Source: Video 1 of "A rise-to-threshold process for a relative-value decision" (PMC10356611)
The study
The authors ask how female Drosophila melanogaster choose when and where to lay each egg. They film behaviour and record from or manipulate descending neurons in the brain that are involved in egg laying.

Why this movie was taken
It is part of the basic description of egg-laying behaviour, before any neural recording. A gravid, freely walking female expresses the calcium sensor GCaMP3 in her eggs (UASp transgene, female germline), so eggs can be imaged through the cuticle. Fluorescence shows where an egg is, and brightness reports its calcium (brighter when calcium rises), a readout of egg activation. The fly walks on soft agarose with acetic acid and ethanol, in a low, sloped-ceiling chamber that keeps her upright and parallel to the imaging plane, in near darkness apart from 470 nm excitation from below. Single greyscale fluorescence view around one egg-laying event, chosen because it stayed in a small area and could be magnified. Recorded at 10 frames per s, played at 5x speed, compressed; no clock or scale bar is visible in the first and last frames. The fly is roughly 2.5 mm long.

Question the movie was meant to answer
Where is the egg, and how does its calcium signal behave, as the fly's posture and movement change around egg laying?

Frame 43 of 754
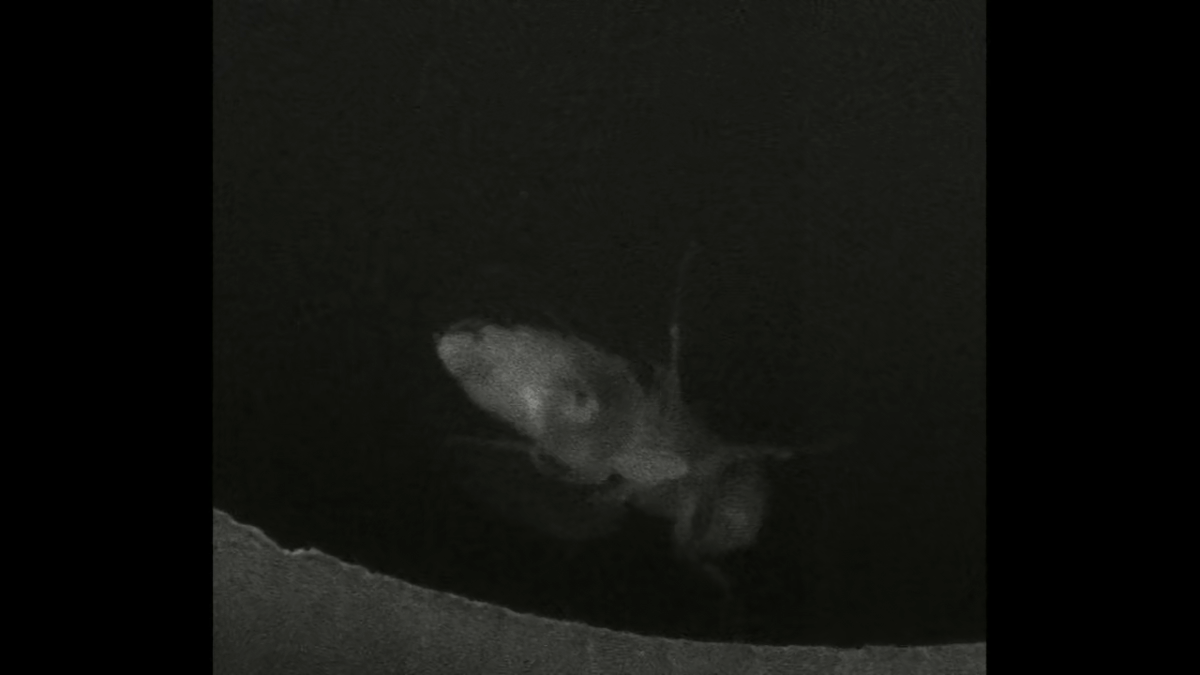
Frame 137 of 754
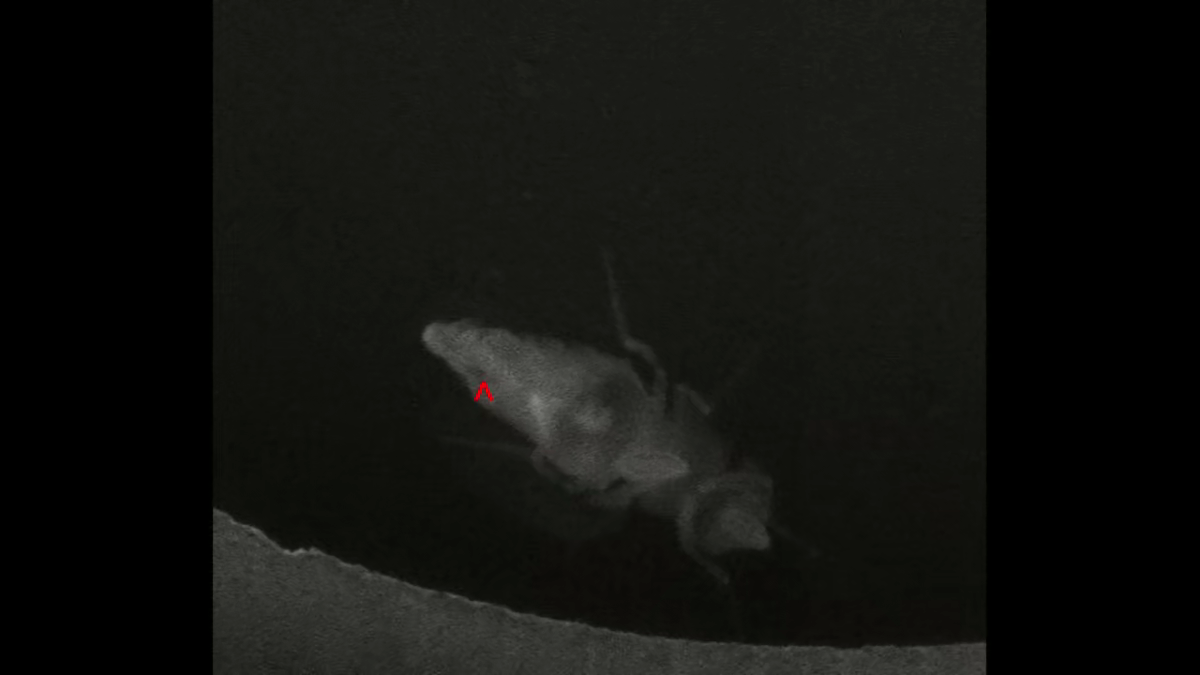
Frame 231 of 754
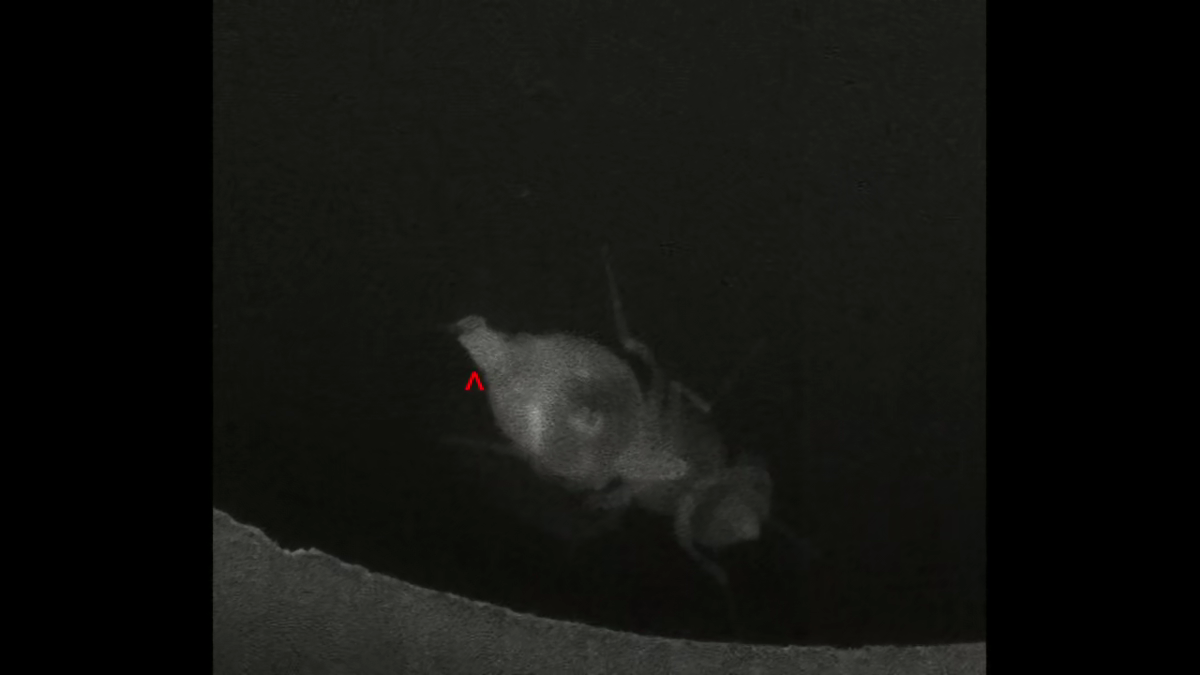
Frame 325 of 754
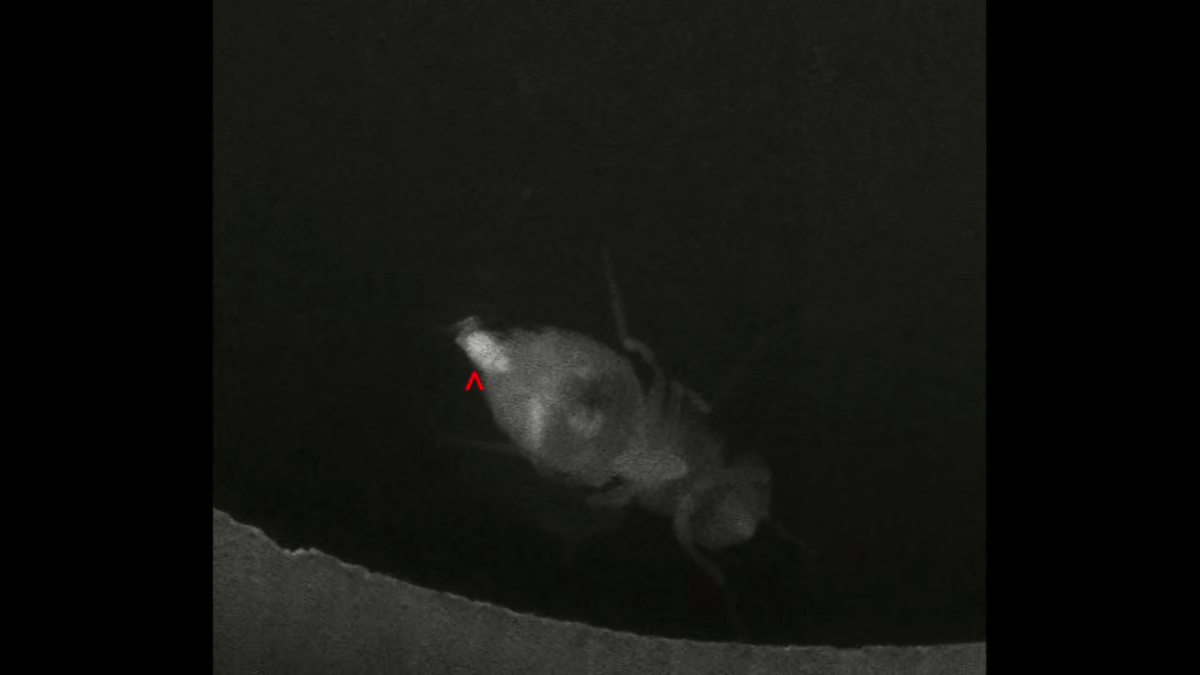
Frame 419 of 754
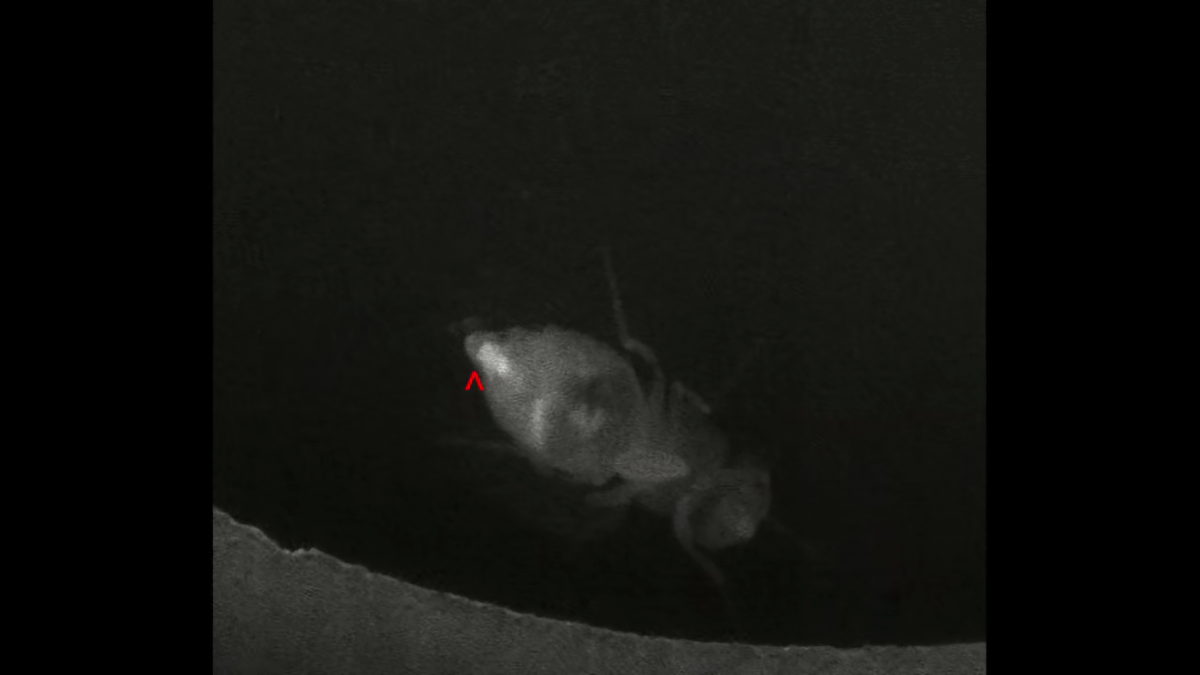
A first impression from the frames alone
Egg brightens as a whole over about 10 s in a held posture, with no travelling front. Seen: the neck forms by about frame 190 and barely changes shape. From about frame 220 it alone brightens, roughly doubles, and levels off near frame 335, while the flank streak and older egg stay level. The visible length rises almost together. Known from notes: in isolated eggs a wave takes about two minutes to cross. Inference: in the living female, calcium may enter around much of the cortex at once or spread faster than in isolated eggs. Alternatively, a front is hidden by the inner quarter of the egg, by blur, or by slow sliding of the egg.

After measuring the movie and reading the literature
Egg calcium rises in seconds, not minutes
In one egg inside one living fly, calcium fluorescence rose along the whole visible part of the egg within about nine seconds, with only a slight head start at the inner end, rather than as the minutes-long wave seen in eggs activated in a dish.

This rests on one egg in one fly, without an inert marker, and one test narrowed the claim.

A fruit fly egg is switched on by a rise of calcium as it travels down the female tract. In isolated eggs this is usually a wave that starts at one pole, most often the posterior, and fills the egg about two minutes later (PMC4400597; about 1.7 um/s). This movie watches it inside an intact, freely moving female.

The observation holds. After the abdomen narrows at its rear, an oblong there brightens from 85 to 156 grey levels between frames 217 and 333, with 10-90% in 88 frames, about 9 s. The flank, mid-abdomen, agarose and background stay flat, and from frame 249 the genital plates stay within half a pixel. A clear plateau at 335 is not confirmed.

Is there a front? Half-rise times across 42 of the egg's roughly 74 pixels fall within 20 frames. Simulated fronts at dish speed would leave nearly all positions dark. But the rise is not strictly simultaneous. The inner, anterior end leads, and the lead grows when the egg's blurred edges are trimmed, to about half a frame per pixel; a sideways lag also persists. The lead shrinks late in the rise, unlike a steady front. So calcium either rises along much of the egg together or sweeps it in roughly 3-7 s.

Could it be optics? Later, posture alone changes brightness strongly, and then bright frames are sharper. During the rise from frame 265 to 325 edge width stays at 8 pixels while signal climbs by more than half. The earliest part is untested. The laid egg, free of cuticle, is bright end to end by frame 685, over six times the older egg: 46 s after onset and 68 s after filming began, too soon for a two-minute wave started within the movie. Its display is near saturation, and frame timing is assumed.

Seen: a seconds-scale rise along the visible two-thirds. Untested: entry sites, trigger, the hidden third, the depth axis, and whether other eggs do the same.

The paper reports a strong GCaMP increase during the scrunch, with stills, but I found no trace, rise time or spatial pattern. The nearest opened work, PMC8331238, describes a 'cortical increase' in isolated eggs, mostly in very dilute solution. What remains new is a fast rise in a living female, unless Kaneuchi 2015, which could not be opened, has it.

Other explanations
1) Fast front from the hidden anterior end (30%). For: inner end leads, and more clearly after trimming edges (-0.48 at half-rise, -0.61 at 30%), matching simulated 40-70-frame crossings. Against: the lead shrinks to -0.20 at 70%; needs roughly 70-170 um/s, some 40-100 times ex vivo (inference).
2) Front sideways or along the viewing axis (15%). For: sideways gradient survives trimming; lateral-cortex starts are 13% ex vivo. Against: sideways lag is absent at 30% rise (-0.01). Depth axis untestable.
3) Calcium rose earlier and the brightening is the egg nearing the cuticle (10%). For: posture alone swings the ROI between about 115 and 185 in frames 515-631; dissected tracts show posterior calcium at lateral oviduct entry; plates shift up to 1.8 px before frame 249; edge metric uninformative before 265. Against: fixed plates after 249; constant edge width from 265 to 325, whereas posture-driven brightening sharpens edges. A wave begun before filming is not excluded by the laid-egg limit.
4) Slow lengthwise wave hidden by blur (3%). Against: simulation up to 16 px blur.
5) Lamp drift, bleaching, display scaling (<2%). Against: flat controls.
6) Separate caveat: file frames may not be 0.1 s (15%). At 30 fps export with dropped frames, times stretch 1.67-fold: rise 15 s, movie start to frame 685 about 114 s, still under 140 s but with less margin.

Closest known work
NEAREST OPENED: PMC8331238 (passages): ex vivo classes full wave, partial wave, none, and 'cortical increase' from multiple places, most common at 0 mOsm and read as uncontrolled entry after excess swelling. Same: rise without a single polar front. Differs: isolated eggs. LEFT AS NEW: the seconds-scale rise of one egg in a living female and the lack of a slow lengthwise front there.
PMC4400597 (passages): ex vivo wave first seen 1'15", whole egg 3'35"; starts posterior 69%, anterior 18%, lateral cortex 13%; 10 mM CaCl2 raises calcium from all cortex; dissected tract (n=3) shows posterior rise at lateral oviduct entry. Differs: slow, mostly posterior, earlier in the tract; here the inner (anterior) end leads slightly.
PMC7252351 (passages): ex vivo speed about 1.7 um/s.
PMC7044060 (passages): actin wave ex vivo; in-vivo-activated eggs seen only after activation.
PMC10965083 (passages): oenocyte control; no live in-vivo calcium found in passages read.
NOT OPENED: PMC4311822 (Kaneuchi 2015; a check, id confirmed); PMC6754564, tried from memory for Hu & Wolfner 2019 and unverified. Either might describe in-vivo dynamics.

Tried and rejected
Sigmoid midpoints per position scattered because a cuticle stripe near +10 px and the tip near -25 px distort them. First old-egg ROI missed the egg (background values); corrected in a check. First synthetic fronts assumed too short a rise; redone in a check. My earlier bound of about 3 s and the view that the gradient was comparable to edge effects were withdrawn after a check. Fixing the clock by matching Fig. 1b failed: its search-to-deposition delay (38.0 to 69.3 s) does not fit the movie (about frames 640 to 681), so it appears to be another event. Searches for live-female egg calcium imaging found no wave measurement beyond the source paper.

